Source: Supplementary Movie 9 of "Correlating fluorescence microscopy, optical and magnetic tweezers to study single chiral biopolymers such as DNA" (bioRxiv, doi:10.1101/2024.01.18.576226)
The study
The authors build an instrument combining optical tweezers, magnetic tweezers and fluorescence microscopy, and use it to stretch, twist and image single DNA molecules in vitro. No cells are present.

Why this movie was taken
It is part of the demonstration of fluorescence imaging of DNA held between two beads. Printed labels mark the trapped bead (top; a magnetic bead, nominally 3 µm, held by the optical trap), the anchor bead (bottom; nominally 5 µm, fixed to the glass) and the DNA tether between them. A further round object at the right edge is unlabelled. Greyscale shows fluorescence of SYBR Gold, a dye that intercalates into DNA, excited at 488 nm; the imaging buffer contains oxygen scavengers. Single panel; the tether lies roughly parallel to the focal plane. Scale bar 1 µm. A clock in seconds is printed but not clearly legible here; the frame interval is not stated for this movie. The DNA length, and whether bead rotation was applied, are also not stated.

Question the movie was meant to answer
How does a fluorescently labelled DNA tether between two beads look and behave over time during imaging?

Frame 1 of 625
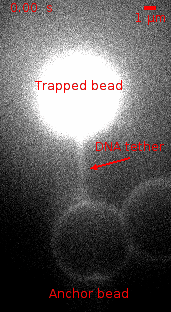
A single DNA molecule, or possibly a few side by side, is held by its ends between two beads, and it is probably under tension, because the tether runs straight from the trapped bead to the near side of the anchor bead with no visible slack or sideways bowing. Slack DNA would coil up through thermal motion; pulling the ends apart removes that entropy and draws the helix out into a line. The anchor bead is fixed to the glass, while the optical trap holds the magnetic bead like a soft spring. A magnetic bead can also be turned, which would twist the DNA if its strands cannot swivel at their attachments.

SYBR Gold makes the helix visible by slipping between base pairs, where its fluorescence rises strongly. In other work, intercalators also lengthen and unwind DNA, so the dye is part of the mechanics. The tether glows faintly but continuously, so dye is bound along its whole visible length of roughly 5 µm. The true span is probably longer, because the trapped bead's saturated glare is wider than its nominal 3 µm and hides the upper attachment. The anchor bead and its neighbour show only a rim, perhaps from surface-bound dye or DNA.

The movie can now test whether the tether stays intact, straight and labelled under illumination, or whether it bleaches, slackens or breaks.

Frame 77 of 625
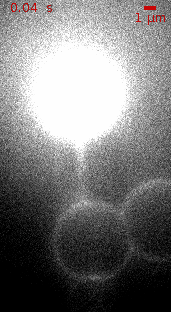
The DNA remains stretched between its two attachments, and nothing suggests that it has slackened, broken or been pulled to a new length. The printed clock reads only 0.04 s, so this is a very short test of stability. The tether still runs straight to the same place on the anchor bead. Taut DNA a few micrometres long usually relaxes within milliseconds, so free slack would probably have had time to bow or blur the line.

The tether looks brighter, but so do the trapped bead, the background and both bead rims. Extra SYBR Gold binding to the DNA would not brighten all of these together so quickly; a rise in illumination or collected light, perhaps as the laser or camera came on, is more likely. The trapped bead's wider glare is therefore not bead growth or movement, and it hides slightly more of the upper tether. Bleaching cannot be judged yet.

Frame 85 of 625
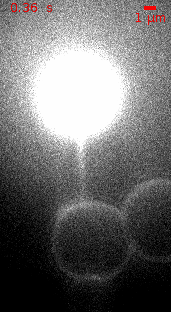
The DNA stays stretched and attached at both ends through about the first third of a second of recording, still running straight to the same place on the anchor bead. What changes is the light around it: the trapped bead's glare shrinks by about 0.4 µm in radius and the background dims, step by step. The glare draws in more on the side away from the anchor, where the haze is brightest, so its outline cannot fix the bead's exact position; the better evidence that the bead has not let the DNA slacken is the tether's unchanged straight path.

SYBR Gold on the bead has probably begun to photobleach, as intercalating dyes do under strong excitation even with oxygen scavengers, though a settling laser could also dim everything together. The tether itself does not measurably fade. It stands out slightly better near the bead as the haze recedes, which does not mean more dye has bound.

The clock advances about 0.04 s per frame here, and the frames before 77 repeat one labelled image. The earlier brightening therefore happened across a single exposure and by a similar factor everywhere, as a partly lit first exposure would give; it says nothing about dye binding.

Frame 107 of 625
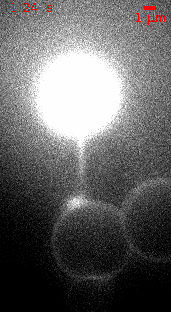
The stretched DNA holds steady while a second, looser body of SYBR Gold-labelled material, probably DNA, moves at the anchor bead beside the tether's foot. At 0.52 s this material lies smeared along the bead's shoulder. It then gathers closer to the tether, blurs and nearly vanishes into the rim by 1.00 s, and returns as a compact bright clump at 1.24 s. Dye binding or bleaching would not normally reverse like this within tenths of a second, and the other rims do not brighten with it.

The likeliest explanation is a DNA molecule held to the bead by one end: with no tension, thermal motion keeps coiling and spreading it and carries it in and out of focus. A drifting DNA clump touching the bead, or slack belonging to the tether itself, remains possible. This supports the earlier guess that DNA coats the rim.

The tether shows no lasting bend or break, though its lower part is faint, and the trapped bead's glare shrinks only slightly further.

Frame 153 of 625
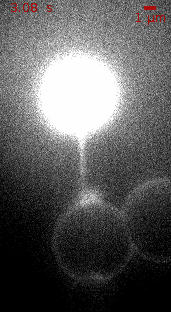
The loose DNA at the anchor bead keeps fluctuating but does not leave, which strengthens the idea that it is held to the bead near the tether's foot. Its SYBR Gold signal is a compact clump on one shoulder at 1.24 to 1.32 s, spreads and fades by 1.80 s, and gathers at the foot at 2.12 s. At 2.60 s it shows as a compact spot off the bead surface, about 1.6 µm from the foot, but by 2.68 s it lies back against the bead, and by 3.08 s it is bright on the opposite side. A free clump would probably have diffused away over nearly 2 s; an unstretched coil with a fixed end would instead swing out and return, as seen here. Whether that coil is a separate molecule or a slack end or loop of the tether's own DNA remains unresolved.

The stretched tether stays straight and attached throughout, so the coil's motion does not measurably disturb it. The trapped bead's glare still shrinks slowly, from photobleaching, a change of focus or both, and the tether shows no clear loss of dye signal.

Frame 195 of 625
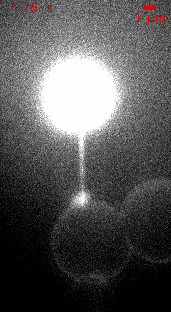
The stretched DNA stays intact, but from 3.56 to 3.80 s it blurs and almost disappears, then returns along the same straight path by 3.88 s. A broken tether would recoil, and bleached dye would not recover, so the DNA and the focal plane most likely moved apart briefly. The trapped bead's glare widens at the same moment, and afterward the tether looks sharper while the anchor bead's rim is fainter, which suggests refocusing. Axial motion of the trapped bead could contribute. The tether's greater brightness therefore need not mean more bound SYBR Gold.

The loose DNA also changes shape while the tether remains visible: it extends outward from the anchor bead at 3.88 s, flattens into a bright patch at 4.52 s, and is rounder by 4.76 s. Focus alone would not easily produce these shapes, so thermal rearrangement of a bead-held coil still fits best, with focus adding to how bright the coil looks.

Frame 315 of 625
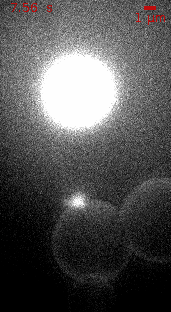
The stretched DNA breaks, or one of its ends detaches, and it recoils onto the anchor bead. It is still whole at 7.40 s. By 7.48 s the upper part is gone and a bent strand about 3 µm long stands on the anchor bead, where the movie's own label marks the snap. By 7.56 s only a soft clump remains. With its upper end free, the helix no longer resists thermal motion and coils up within about a tenth of a second.

The trapped bead shifts about 0.3 µm away from the anchor, which itself stays put, as a trap should pull it once the DNA's load is lost. That confirms the tension inferred earlier. The clump on the anchor bead gains about as much SYBR Gold signal as the visible tether had carried, so failure was probably near the trapped bead, though its glare hides the site. Light-driven cutting is known for intercalating dyes such as YOYO-1 (PMC5687005) and could have acted here; attachment failure is also possible.

Before the snap, the loose DNA threw out an arm just over 1 µm long at 5.08 s, swung to the other side of the tether by 5.40 s, and dimmed at about 6.0 s without recovering, while the tether kept its brightness. It may have lost a piece or moved out of focus. The recoiled tether now resembles it, supporting a coil held by one end.

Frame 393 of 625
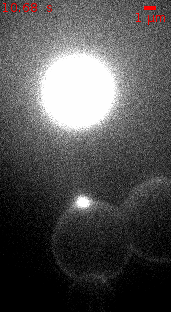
The broken DNA now lives as a relaxed coil on the anchor bead, constantly reshaped by thermal motion, with no tether rebuilt in this interval. Its SYBR Gold signal shows two lobes at 7.64 s, a compact clump at 7.72 s, a soft smear along the bead surface at 7.96 s, a compact spot at 8.60 s, an outward lean at 9.08 s, two lobes about 1 µm apart at 10.20 s, and one round clump again at 10.68 s. A relaxed coil this size typically rearranges within about a tenth of a second, so these are probably independent shapes, not slow steps. The clump stays at the old foot, so an end is still held there.

The two lobes may be the recoiled tether and the earlier loose DNA overlapping, though one molecule could briefly look double. The clump's total signal stays about level through these shape changes, so its brightening when compact is mainly concentrated dye, with no measurable bleaching or loss of DNA yet. A small spot also flickers on the neighbouring bead's rim, clearest at 8.60 s, probably another bead-held DNA.

The trapped bead holds its new position, as expected with no DNA load.

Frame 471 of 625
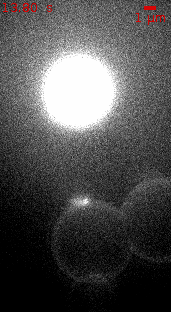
The coil on the anchor bead loses DNA: SYBR Gold-labelled pieces appear apart from it, and its own signal drops as they do. From 11.08 to 11.40 s a faint spot lies about 2 to 2.5 µm from the coil and moves round toward the bead's shoulder, while the coil dims by roughly a tenth. At 11.88 s the coil stretches into two lobes about 2 µm apart. From 11.96 s a spot stands clear of it, brightest 3 µm out at 12.20 s, then fading with distance until a last trace about 5 µm away at 12.68 s. It moves by up to about 1.2 µm in 0.08 s, as a short free DNA coil could, going in and out of focus.

The coil that stays is roughly two-fifths dimmer than before and remains so through 13.80 s. The anchor bead's rim and the background scarcely change, and the fall comes within about a second, with the spots, not as a steady decline. Bleaching or focus alone therefore fits poorly. The first spot may have been a separate piece, or the same piece still joined by a strand too dim to see before it broke free.

Light-driven cutting would fit both these losses and the snap, but release of a second molecule from the bead would too; the movie does not show the cut.

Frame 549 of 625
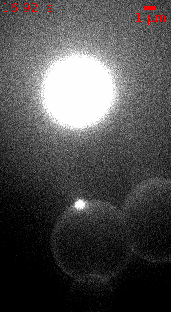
The DNA left on the anchor bead keeps switching between compact and extended shapes, as expected for a relaxed chain held by an end and shaken by thermal motion. It is a round clump at 14.36 s, a bent strand with two bright lobes about 1.1 µm apart at 14.84 s, compact again at 15.32 and 15.88 s, drawn along the bead's shoulder at 16.44 s, opened into a strand about 1.7 µm across at 16.68 s, and tight and bright at 16.92 s. Its brightest part mostly stays within about half a micrometre of the same place, while most extensions reach toward the shoulder away from the neighbouring bead. That place is probably near the attachment, with the looser DNA exploring around it, though two overlapping molecules remain possible.

The clump's brightness at 16.92 s comes from compaction: its total SYBR Gold signal stays near the reduced level left after the separate pieces departed. The lost DNA has not returned, and little more is lost here. No further separate piece appears, and no tether re-forms.

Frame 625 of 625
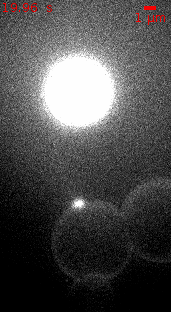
The broken DNA ends the movie still held on the anchor bead as a relaxed coil, about 12.5 s after the snap. It spreads slightly along the shoulder at 17.40 s, dims into a looser patch at 17.88 s, and at 18.44 s sends a faint lobe over 1 µm along the shoulder away from the neighbouring bead. It is compact at 19.00 s, spreads again at 19.16 and 19.40 s, and ends compact at 19.96 s. The brightest part stays within about 0.3 µm throughout, which fits a nearby attachment. Repeated spreading toward the same shoulder could reflect weak flow, surface sticking or a second molecule anchored there. At 19.16 s a bright spot also shows briefly on the neighbouring bead, probably another bead-held DNA.

The coil's total signal holds level apart from the brief dimming near 18 s, so this interval shows no clear further loss of DNA or dye. The tether therefore failed mechanically, at its attachment or through a cut, while its SYBR Gold label outlasted it. The trapped bead stays in place, and no new tether forms, leaving a reduced, recoiled coil as the lasting outcome.

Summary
DNA held at both ends stays straight because tension removes the slack that thermal motion would otherwise coil up; SYBR Gold, intercalated between base pairs, makes it visible. From 0 to 7.40 s the tether ran straight from the trapped bead to the anchor bead, apart from a brief blur at 3.56 to 3.80 s that was probably defocus. Meanwhile a looser labelled body, probably DNA held by one end, changed shape at the tether's foot from about 0.44 s.

Between 7.40 and 7.48 s the tether failed, probably near the trapped bead. The remaining strand recoiled into a clump on the anchor bead by 7.56 s, and the trapped bead shifted about 0.3 µm away, as expected when a trap loses its load. The clump then kept compacting and extending as a relaxed chain. Between about 11.1 and 12.5 s labelled pieces appeared apart from it, one of them drifting off, and its total signal fell by roughly two-fifths, then held nearly level to 19.96 s. No tether re-formed.

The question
The movie answers this partly. It clearly shows that a SYBR Gold-labelled tether looks like a thin, continuous line under tension (frames 1, 107 and 195), remains visible for about 7.4 s, then fails suddenly and recoils within about 0.1 s of the first broken view (reported at frame 315). The DNA left on the anchor bead is dimmer after losing pieces but still clearly labelled at the end (frames 471 and 625), so label survived longer than the tether.

It does not show why the tether failed, whether it was one molecule, or whether it was twisted. Changing focus and the trapped bead's glare prevent a bleaching rate for the tether early on, although its signal does not visibly fall before the snap. One rupture gives no typical lifetime.

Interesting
First, loose DNA fluctuated at the tether's foot before the snap and dimmed at about 6.0 s while the tether did not. It could be a second molecule held by one end, or slack from the tether's own DNA. A companion movie shows an anchor bead carrying several separate DNA molecules that flutter in this way, and the neighbouring bead here shows flickering spots too, so I am fairly confident it is held to the bead but unsure of its identity. Lower DNA coating density and simultaneous force records could separate these.

Second, the tether failed under illumination without obvious fading. The authors attribute a break in a companion movie of braided DNA to reactive oxygen species, so light-driven damage is plausible, but attachment failure is not excluded. Comparing lifetimes across laser power, dye dose, scavenger level and force, with dark controls, would test this; remnant length could locate the failure.

Third, the pieces seen between 11.08 and 12.68 s were probably lost from the coil, because its signal fell as they appeared and did not recover; confidence is moderate to high. Whether they were cut from a chain or were a whole second molecule let go is open. Imaging every piece in three dimensions, and repeating at lower laser power, could distinguish these.

